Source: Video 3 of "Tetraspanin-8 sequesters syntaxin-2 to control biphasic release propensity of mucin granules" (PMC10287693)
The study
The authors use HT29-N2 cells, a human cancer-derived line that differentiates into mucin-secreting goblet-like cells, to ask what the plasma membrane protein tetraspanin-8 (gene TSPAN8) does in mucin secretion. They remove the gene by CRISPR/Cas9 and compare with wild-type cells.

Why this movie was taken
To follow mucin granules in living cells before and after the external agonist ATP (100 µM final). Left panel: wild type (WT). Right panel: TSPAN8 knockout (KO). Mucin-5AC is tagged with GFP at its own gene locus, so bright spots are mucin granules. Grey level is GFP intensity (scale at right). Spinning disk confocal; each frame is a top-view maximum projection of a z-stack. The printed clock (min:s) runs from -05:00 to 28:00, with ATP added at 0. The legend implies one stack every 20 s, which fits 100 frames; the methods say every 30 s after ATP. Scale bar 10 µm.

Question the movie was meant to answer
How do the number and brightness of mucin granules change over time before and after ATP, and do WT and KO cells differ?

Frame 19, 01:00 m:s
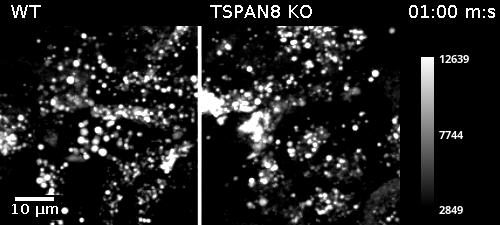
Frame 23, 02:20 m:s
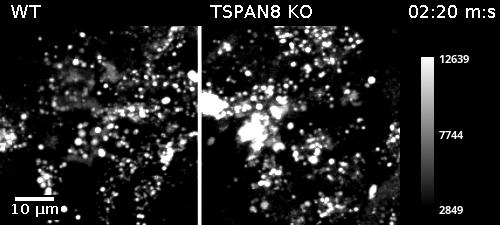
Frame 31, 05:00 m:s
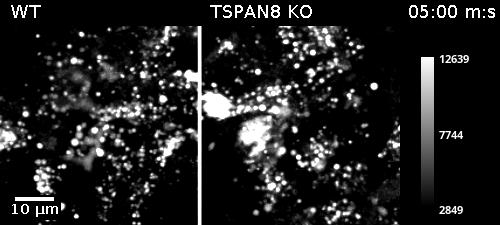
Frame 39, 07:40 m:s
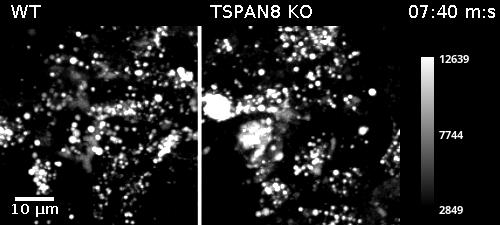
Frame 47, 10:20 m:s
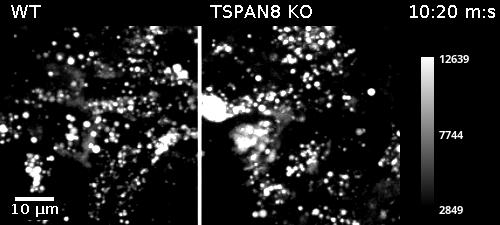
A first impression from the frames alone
Edge mass rounds up, then dims within a nearly fixed outline, while the central patch thins irregularly. Frames: the irregular flare at 01:00 becomes a smooth, rounded body about 6-7 µm wide by 03:20-05:00. It stays saturated for about 20 min, then falls to an even, fine-textured grey with little change in outline. The central patch stays ragged, becomes mottled and breaks into remnants. Known: a free mucin gel swells and frays as it hydrates, whereas material in a bounded space takes the shape of that space. Inference: the edge mucin may fill a sealed or narrow-necked lumen, or a large compound-fusion cavity, and leak out slowly. The central patch may be open to the medium. If so, the most striking KO burst could reflect local architecture as much as loss of TSPAN8. Part of the late dimming is shared by the whole KO field.

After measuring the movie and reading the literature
One mucin pool stays inside cell layer
After ATP, one site in one TSPAN8-knockout field forms a smooth, very bright pool of mucin that appears to lie within the cell layer and keeps its shape for about 25 minutes; whether it is sealed in is untested, and its late fading matches the whole field, so it does not show a slow leak.

What would decide whether this mucin is enclosed - a membrane marker, a fluid-phase dye and unsaturated 3D stacks - is not in these files. What follows rests on one body in one knockout field.

Goblet-like cells answer ATP by releasing mucin from many granules. At one site beside the knockout panel border, granules merge at frame 18 into a bright irregular mass, which becomes a smooth rounded body by frames 26-31. Its outline then changes little: area 648-822 pixels to the end, overlap with frame 60 of 0.73 or more. The neighbouring central patch breaks up, with overlap falling to 0.27. The patch dims while surrounding granules do not, so its thinning is its own. These parts of the first reader's account hold, although the border cuts the body and its centre is clipped for about 18 minutes.

The side view in Video 2 very probably shows the same body whole, inside a continuous layer and below the faint puffs of mucin above it. The same placement is found before ATP and after it, and two flares beside the body fall where predicted. Two results weaken the match: other scales correlate as well, though at shifting positions, and the matching sideways drift proved to be largely shared by the field. Confinement within the layer is the best reading at about 50%; an open apical pit remains possible. The central patch lies deeper, which gives no support to the idea that it is the one open to the medium.

The proposed slow leak fails its test. From frame 82 to 94 the body falls to 0.68 of its value, and so do individual granules across the knockout field; both then partly recover, while WT granules are steady. A shared imaging change explains this best. A leak during the clipped period cannot be seen.

Nor is a lasting round shape special to the knockout. With TSPAN8 intact, rounded blobs appear within 40 seconds in Video 1 and are still visible at 28 minutes, and Fig. 2h marks a round lasting WT blob. My attempts to count such bodies in Video 1 and in WT of Video 2 did not work, so no genotype comparison is possible.

The paper counts granules and marks apical release; no passage or figure examined comments on this body. The nearest known result is sticky extracellular MUC5AC coating the same cells. What is left is a modest caution: at one site, mucin that left its granules may have stayed in the layer.

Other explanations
1. Cohesive secreted mucin gel in an open dip of the apical surface: about 30%. For: Video 1 blobs persist; same-lab work finds extracellular MUC5AC sticky and coating cells. Against: body lies within the layer and is unusually bright; one Video 1 blob grew from 203 to 424 px (neighbours may contribute) while the body changed about ±12%. n=1 each, so weak.
2. Damaged or dying cell whose granules fused or broke: about 12%. For: abrupt filling at one site. Against: neighbouring granules stay distinct; bulk tubulin release not raised, which cannot exclude one cell.
3. Clipping or focus as the whole cause of the body: about 5%; it is a distinct structure in this movie, and probably in both projections. Remaining 3%: other.
4. For the late dimming alone: a shared field change (bleaching, focus or light loss), about 85%. Equal fall and partial recovery in granules and body. The recovery argues against bleaching alone.
5. GFP brightening when acidic granules are neutralised on fusion (established knowledge) could explain the flare under either open or enclosed release; untested.
6. TSPAN8 loss as cause: cannot tell, 1 site in 1 field.

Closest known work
NEAREST: PMC3667631 (opened by passages). Same cell line; extracellular MUC5AC expands, sticks and coats the cell surface. Same: released mucin stays with the cells. Different: fixed cells, 2 h PMA, no pooled body within the layer. Left as new: one live example of a bright, shape-holding mucin pool that appears to lie within the layer.
PMC10287693 (source, opened): same movies; reports release and granule counts, not the retained body.
PMC12866826 (opened by passages): colonic goblet cell compound exocytosis, granules fuse and empty rapidly; MUC2, carbachol; no long-lived pool in the passages read.
PMC3776272 (opened by passages): review; mucin hydrates just after exocytosis; compound exocytosis not well described in airway secretory cells.
PMC11514049 (opened by passages): Xenopus mucin maturation after secretion; different system.
Eight searches gave no match for a long-lived mucin-GFP pool inside an HT29 layer; searching covers titles and abstracts of open papers only.

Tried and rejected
Centroid-track correlation as proof of the side-view match: rejected after its control, since field drift gives r 0.73-0.90 in most windows. Early mean-intensity kymograph matching gave no unique place. Small-scale matches (0.7-0.95) correlate as well as scale 2.0 and are rejected only because their offset is inconsistent. Granule autocorrelation as a scale test was undecided: lag ratio about 1.4-1.5, between the 0.83 the bars imply and the fitted 2.0. One script stopped on an index error and was rerun in part; the granule-width test for Video 2 was not completed. First intensity boxes were misplaced (a check ROI values discarded). Counting persistent new spots in Video 1 did not separate ATP from unstimulated cells late on (44/116 versus 17/54). Counting smooth bodies in Video 2 WT failed because of clumps present before ATP. A WT grey patch that appears after ATP in this movie thins by about frame 60, so it is not a match.

